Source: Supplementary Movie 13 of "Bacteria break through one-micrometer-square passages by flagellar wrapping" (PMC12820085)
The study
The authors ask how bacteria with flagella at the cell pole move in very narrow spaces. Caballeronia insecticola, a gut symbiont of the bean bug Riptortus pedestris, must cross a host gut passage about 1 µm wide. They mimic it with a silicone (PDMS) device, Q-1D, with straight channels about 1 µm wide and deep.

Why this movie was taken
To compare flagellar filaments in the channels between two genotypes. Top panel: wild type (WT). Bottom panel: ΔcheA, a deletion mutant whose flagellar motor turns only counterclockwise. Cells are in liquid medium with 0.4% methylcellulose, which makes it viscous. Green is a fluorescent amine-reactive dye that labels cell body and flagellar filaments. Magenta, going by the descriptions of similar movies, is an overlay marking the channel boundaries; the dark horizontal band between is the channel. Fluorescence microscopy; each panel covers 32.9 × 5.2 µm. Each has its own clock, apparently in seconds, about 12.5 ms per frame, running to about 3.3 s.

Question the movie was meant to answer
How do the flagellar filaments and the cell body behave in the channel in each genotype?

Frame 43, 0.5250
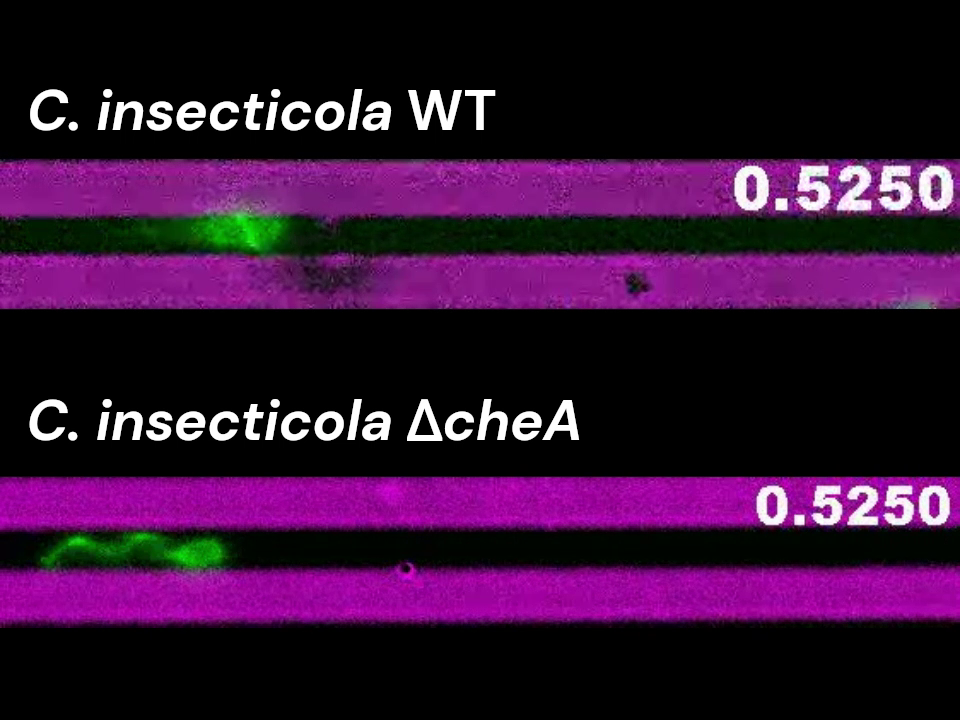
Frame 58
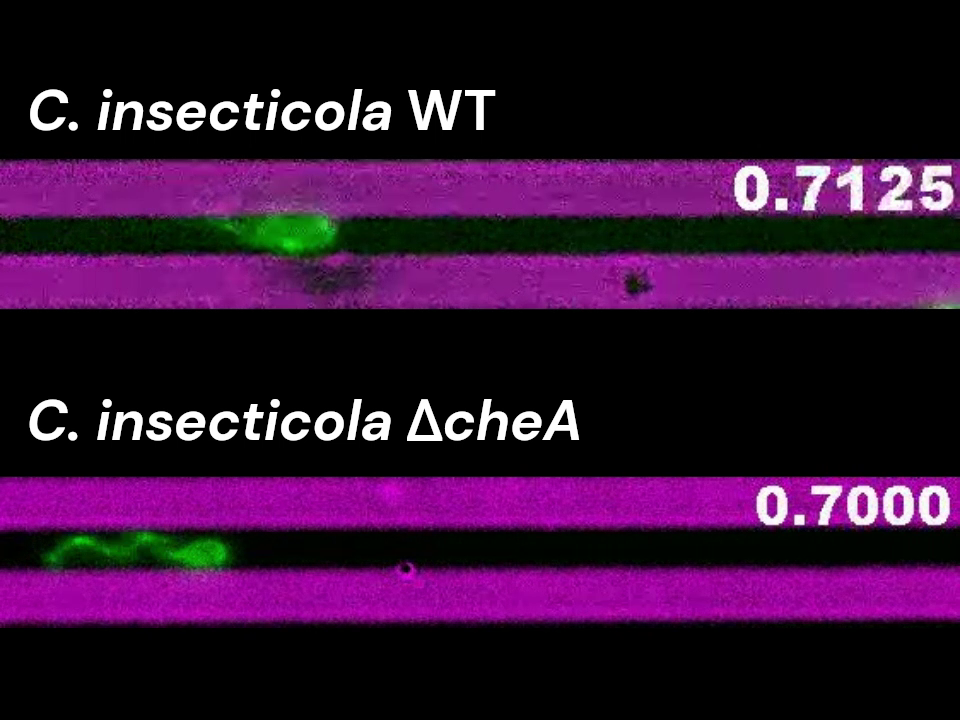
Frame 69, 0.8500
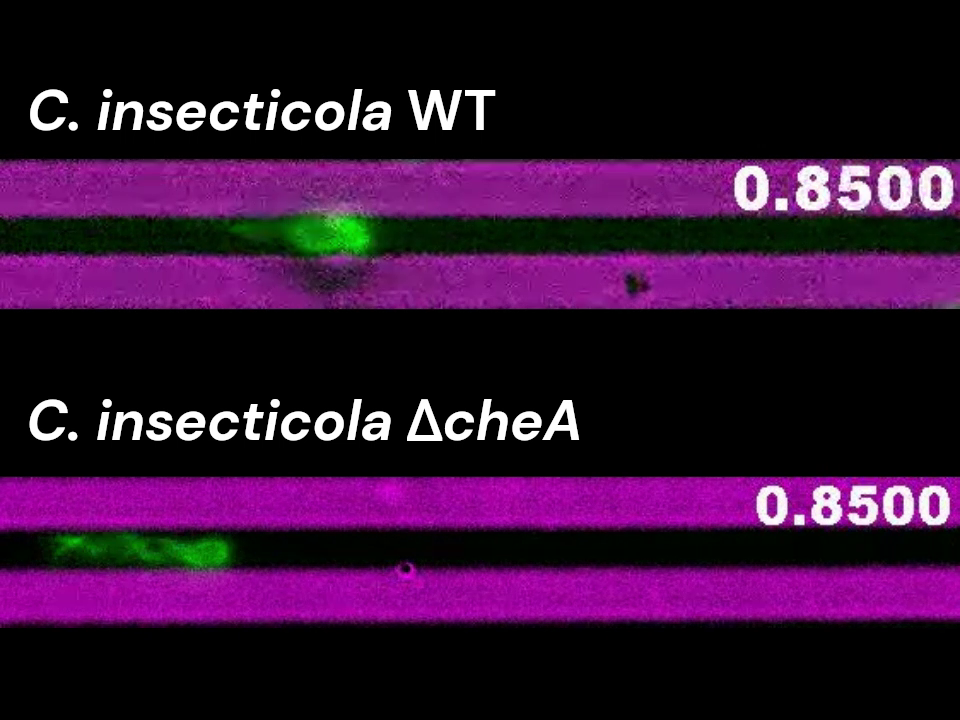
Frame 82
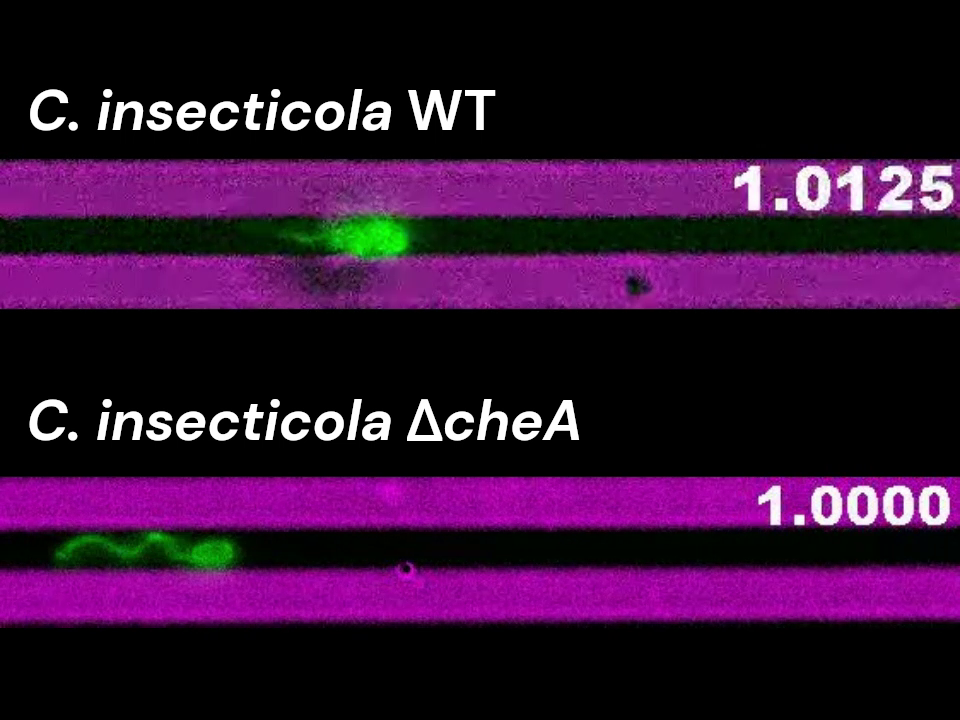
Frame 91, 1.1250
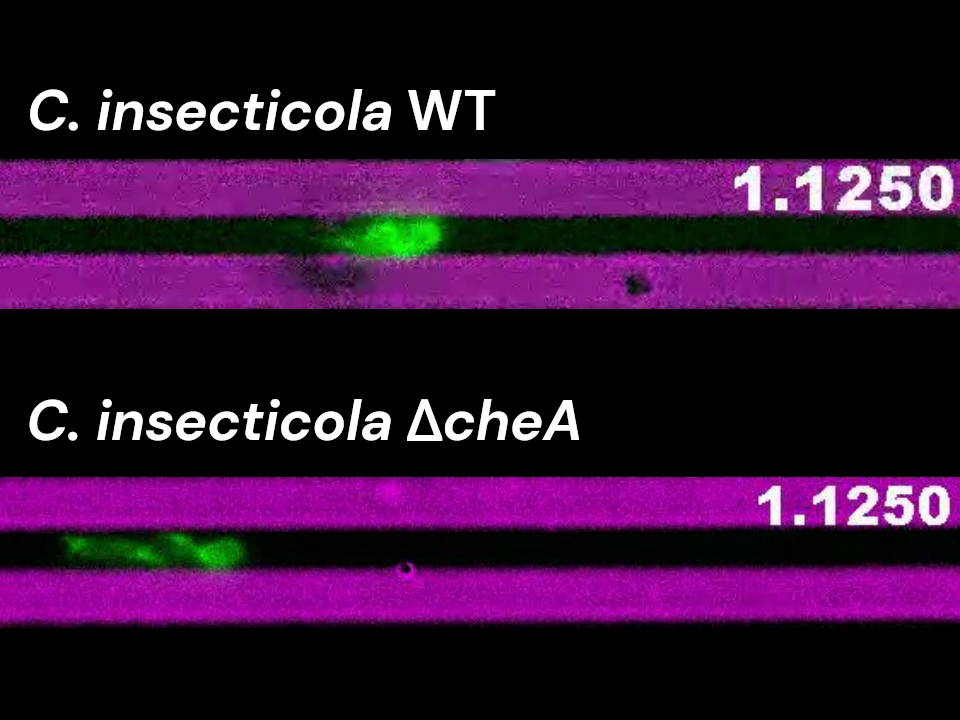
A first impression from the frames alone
Advance per apparent filament turn seems to rise when the wrapped filaments turn slowly. Speeds and band rates in my notes give about 0.4 µm per apparent turn at 20-26 turns/s (clock 0.1-0.4, 0.7, 0.85), about 0.5-0.6 µm at 8-10 turns/s (near 0.5-0.6 and 3.25) and about 0.7 µm at the restart (10 µm/s, 14 turns/s, near 3.0). At about 0.56-0.6 a band was nearly fixed in the channel while the body moved through it, which would put the instantaneous advance nearer the 1.6 µm band spacing than the mean rate suggests. Established: a rigid swimmer in a Newtonian fluid at low Reynolds number has an advance per turn set by geometry, not by rate. Inference: the viscous polymer medium, a changed wrap or gap, or wall contact could make slip depend on rate. Aliasing of the fast rates is a serious alternative.

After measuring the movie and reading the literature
A wrapped bacterium slips less in one slow stretch
In one bacterium moving through a 1-µm channel with its flagella wrapped round it like a screw thread, each apparent turn usually carried it about 0.4 µm, but in one slow stretch about 0.8-0.9 µm, and a general link between slow turning and less slip is suggested but not shown.

A bacterium that wraps its flagella around its body works like a screw, and the distance gained per turn tells how much the thread slips. In a simple viscous fluid, with a fixed shape, that distance should not depend on turning rate. The first reader thought it did. What decides the cause (more cells, faster imaging, flow tracers) cannot be tested here: this is one cell in one recording.

I measured Movie S10, the same clip with less compression. Bright oblique bands about 1.4 µm apart run backward over the body; the spacing matches the coil pitch in the paper's model. Advance per band passage averaged 0.38 µm above 18 Hz (21 windows), 0.45 at 14-18 Hz (10), 0.53 at 10-14 Hz (3) and 0.65 below 10 Hz (3). Speed against rate has an intercept of 3.3 µm/s, more than rate noise gave in simulation. The clearest case is frames 40-48: the body went forward at 5.9 µm/s while the band slipped back at only 3-4 µm/s, so the thread gripped at 0.6-0.7 of its own speed instead of about a quarter. Only 1 of 37 windows reaches this.

Several results go against a general rule. A slow window at frame 223 gave 0.37 µm, no excess. Without frames 36-60 and the restart, the intercept reaches zero. Inverse regression gives a negative one. Front and rear edges disagree by 2-4 µm/s in short windows, and the rear edge removes the excess in the last slow stretch.

Aliasing is unlikely but not excluded. The same species unconfined turns at 52-66 Hz, and its advance resembles what an 80-Hz shift would give here. Against it, slow bands are sharp, contrast is flat, and neither alias gives constant advance; exposure is unknown. Flow is also open: cells in both neighbouring channels move right, though this cell halts near frame 217.

Separately, source frames seem to be missing at 2.40-2.44 s: the cell jumps 1.08 and 0.45 µm, debris stays still and the clock runs on. ΔcheA frames are repeated in pairs.

My preferred reading, about 40%, is a brief change of wall contact or clearance that slows the thread and improves its grip. That is inference. The paper, as far as I read it, describes a corkscrew but measures neither rate nor slip; its supplementary figures were not viewed as images. The nearest opened work uses the same kymograph method on unconfined P. putida.

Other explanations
1. Measurement noise and edge bias (about 25%). For: noise in f lifts the intercept; the two edges disagree by 2-4 µm/s in short windows; the trend rests on few slow windows. Against: the intercept on all windows exceeds the null range, and the lab-frame kymograph shows the slope change by eye.
2. Aliasing at 80 frames/s (about 10%). For: an unconfined wrapped cell in S9 turns at 52-66 Hz, above the 40-Hz limit here, and its advance of roughly 0.06-0.10 µm per turn resembles the 0.054-0.111 that an 80-Hz shift would give here. Exposure time is not known. Against: slow bands are sharp; contrast is flat with rate (ratio 1.01; f+80 predicts 2.26 for full exposure); rates change smoothly; neither alias makes advance constant (CV 0.19 and 0.27 against 0.25). If f+80 were true, advance would rise with rate (r=0.57) and the finding would reverse.
3. Channel flow adding constant drift (about 10%). For: cells in both neighbouring channels also move right at roughly 5-9 µm/s. Against: this cell halts near frame 217 while the noisily tracked upper neighbour seems not to. No tracer test is possible.
4. Slip set by rate through the polymer (about 10%). For: a reviewer noted pronounced shear thinning. Against: authors quote 6 ms relaxation for 1% methylcellulose and about 10% speed change in their model; advance varies from 0.44 to 0.76 at 11-13 Hz.
5. Unseen filaments turning at another rate (about 5%): the authors assume three.

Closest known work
Nearest opened: PMC5711944 (keyword passages), Hintsche 2017, Pseudomonas putida. Same: wrapped bundle rates from kymographs (about 50 Hz in the wrapped mode, 200 Hz push/pull, in stuck cells), and slower swimming when wrapped. Different: unconfined, no advance per turn against rate in the passages read. Left as new: variation of advance per turn within one run of one confined wrapped cell.
PMC12820085 (opened), the source: same cell, corkscrew model, no slip measured.
Not opened, abstract openings only: PMC6299084 (Shewanella flagellins), PMC9251625 (speed in complex fluids), PMC3747275 (slippage between helical flagella, relevant to rival 5). Ref. 13, the first report of wrapping in this symbiont, was not found in the open collection and might hold rates.

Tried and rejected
Frame-by-frame phase unwrapping gave phase slips (about 6% of steps above 0.4 cycle); replaced by windowed fits. First tracking ran into the clock text; redone below it. The 17-19 µm/s peak at 2.4 s was rejected as missing frames. Links to tail brightness, spacing and time are weak (-0.07, 0.12, 0.31). Rates for other species in S9 were unreliable. Tracking of the upper neighbour is noisy, so it is only a weak flow test.

